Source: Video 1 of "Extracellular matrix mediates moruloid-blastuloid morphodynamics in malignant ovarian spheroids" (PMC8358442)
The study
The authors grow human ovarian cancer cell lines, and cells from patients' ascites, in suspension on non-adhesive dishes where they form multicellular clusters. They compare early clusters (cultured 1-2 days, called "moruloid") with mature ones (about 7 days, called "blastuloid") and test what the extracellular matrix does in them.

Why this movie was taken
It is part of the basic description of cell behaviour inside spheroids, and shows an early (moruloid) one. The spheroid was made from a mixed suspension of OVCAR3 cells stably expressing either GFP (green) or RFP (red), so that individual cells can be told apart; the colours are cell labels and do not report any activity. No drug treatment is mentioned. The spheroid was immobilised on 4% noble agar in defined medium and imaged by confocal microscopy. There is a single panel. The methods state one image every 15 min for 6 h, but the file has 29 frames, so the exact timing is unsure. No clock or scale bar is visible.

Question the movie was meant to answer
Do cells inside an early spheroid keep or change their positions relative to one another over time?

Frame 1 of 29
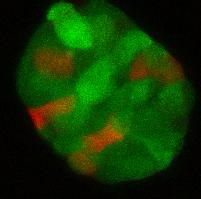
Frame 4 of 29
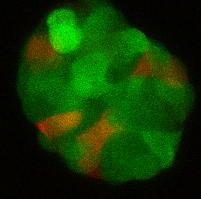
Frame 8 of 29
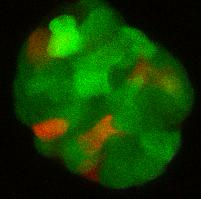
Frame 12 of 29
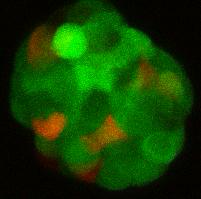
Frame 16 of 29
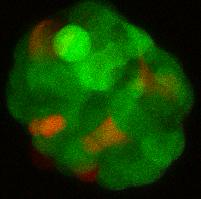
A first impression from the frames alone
Two neighbours reverse their inside-outside order without either leaving the cluster. Seen: at frame 1 the GFP cell reaches beyond the surface and the RFP cell lies deeper along the flank. By about frame 5 they are side by side. By frame 29 the RFP cell holds the surface while the GFP cell, now spherical, lies inside it against the central GFP cell. The two move in opposite directions for much of the movie, so whole-cluster drift or growth of the section cannot produce the reversal. Inference: this is a local leapfrog in which a surface cell is internalised and a deeper cell takes its surface place, which answers the movie's question more directly than cell shape changes do. The first frame-to-frame jump is large and may include settling.

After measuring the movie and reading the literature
One edge cell shifts inward past its neighbour
In one young ovarian cancer cell cluster, a bright green cell at the edge slides past a red neighbour and ends up farther inside in the imaged slice, while the red cell stays near the edge; the paper itself outlines this pair, and one slice cannot show whether the green cell is truly inside.

What could not be tested comes first: the movie is one optical plane of one early spheroid, so whether any cell became internal in 3D is open, and no cause was tested.

The reader reported that a bright GFP cell and an RFP neighbour reverse their inside-outside order. The order change is in the pixels (1 of 1 pair, 1 early movie) but is one-sided. At frame 1 the lobed green cell reaches the margin and the red cell lies deeper. By frame 5 they are equally far from the centre (73.8 and 72.7 px), and by frame 29 at 46.0 and 79.3 px. From frame 5, green depth rises from 24 to 40 px while red changes from 22 to 19. Most of the red cell's outward move falls in frames 1-4, where settling is possible. So one cell moves inward past an already peripheral neighbour; a mutual leapfrog is not shown.

In-plane drift does not explain it: an affine fit to the rest leaves 28 px for the green cell against 6.7 px rms, and its neighbours' measured flow has a median of about 8 px. Saturation, repeated frames and bleed-through were excluded.

Several measurements go against internalisation. Red lies within the green disc in frames 2-28 with green undimmed near the peak, so the cells overlap in depth. At a stricter outline the green cell sits in a notch until frame 20. By the hull measure 3 of 5 labelled objects become deeper, not just this one, the section grows by 11% and the red cell turns from solid to ring, all as expected if the section shifts. I put true internalisation at about 30%.

In V2, the only other two-colour movie, 2 GFP cells shifted 4-5 px radially with no reversal, but it shrinks abruptly at frames 6-8 and the normalised non-affine motion differs only modestly (0.077 vs 0.050).

The source paper already shows this. Fig 2G outlines the same pair at 0 and 6 h in these arrangements as motile cells and plots displacement; Fig 5A shows single cells entering early spheroids. The passages read lack only the radial reading. Inward movement from the spheroid surface is a known kind, cited in PMC7455028; population-level reversals are filmed in stem cell aggregates (PMC7788919).

Verdict: a real relative displacement, overstated as an exchange of surface places, and already illustrated by the authors. Z-stacks tracking both cells in several early spheroids would settle it.

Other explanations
1. Tilt or sinking through the slice, or a green cell riding on the upper or lower cap and only looking internal (about 45%, can coexist with real sliding). For: depth overlap in frames 2-28; 3 of 5 labelled objects deepen; new lobes and section area +11% (24520 -> 27331 px); red cell turns from solid to ring (core 83 -> 39, rim 45 -> 43, frames 5-29). Against: neighbours move far less in-plane than the green cell, whose outline stays sharp. Decisive test, z-stacks, cannot be run.
2. In-plane drift, rotation or uniform growth as sole cause (<5%): residual after affine fit.
3. Shape change: loss of the outer lobe and rounding moves the centroid in frames 1-12 (contributes), but the round disc moves a further 21 px down in frames 12-29.
4. Entosis (<10%): no red envelope around the green cell seen. A dying or pre-mitotic rounded cell: not excluded; no division seen by frame 29.
5. Bleed-through or saturation: rejected.

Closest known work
Nearest: PMC8358442 (source; opened): same pair outlined and called motile, with displacement plotted, and entry of single cells into early spheroids (Fig 5A). Left as new: only the radial description of this one pair.
PMC7455028 (opened, passages): models the Dorie et al. 1982/1986 work on "migration and internalization of cells and polystyrene microspheres in tumor cell spheroids". Same: inward movement from the surface of tumour spheroids. Differs: well-developed spheroids, population distributions, proliferation-driven flow. Dorie's originals known only through it.
PMC7788919 (opened, passages): time-lapse of stem cell aggregates in which inner and outer populations reverse; differs: adhesion mutants, populations; its wild-type mix showed no sorting pattern.
PMC12442610 (opened, passages): fluidised breast spheroids; differs: RAB5A-driven, spreading.
PMC5624876, PMC10091871 (abstract openings only): entosis, a rival not seen here.

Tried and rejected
Threshold segmentation of the green cell merged with the central GFP cell from frame 11; replaced by a disc fit. Drift, rotation and stretch: flow plus affine fit. Bleed-through, saturation. V1 vs V2 non-affine residual over 24 intervals, divided by cluster radius: 0.077 vs 0.050 rms, a modest contrast, not used as proof. Count of labelled objects getting deeper: 3 of 5, against a special exchange. My first draft's "neighbours move 4-7 px" was an affine prediction; the measured value replaces it. Searches gave no direct single-cell match.

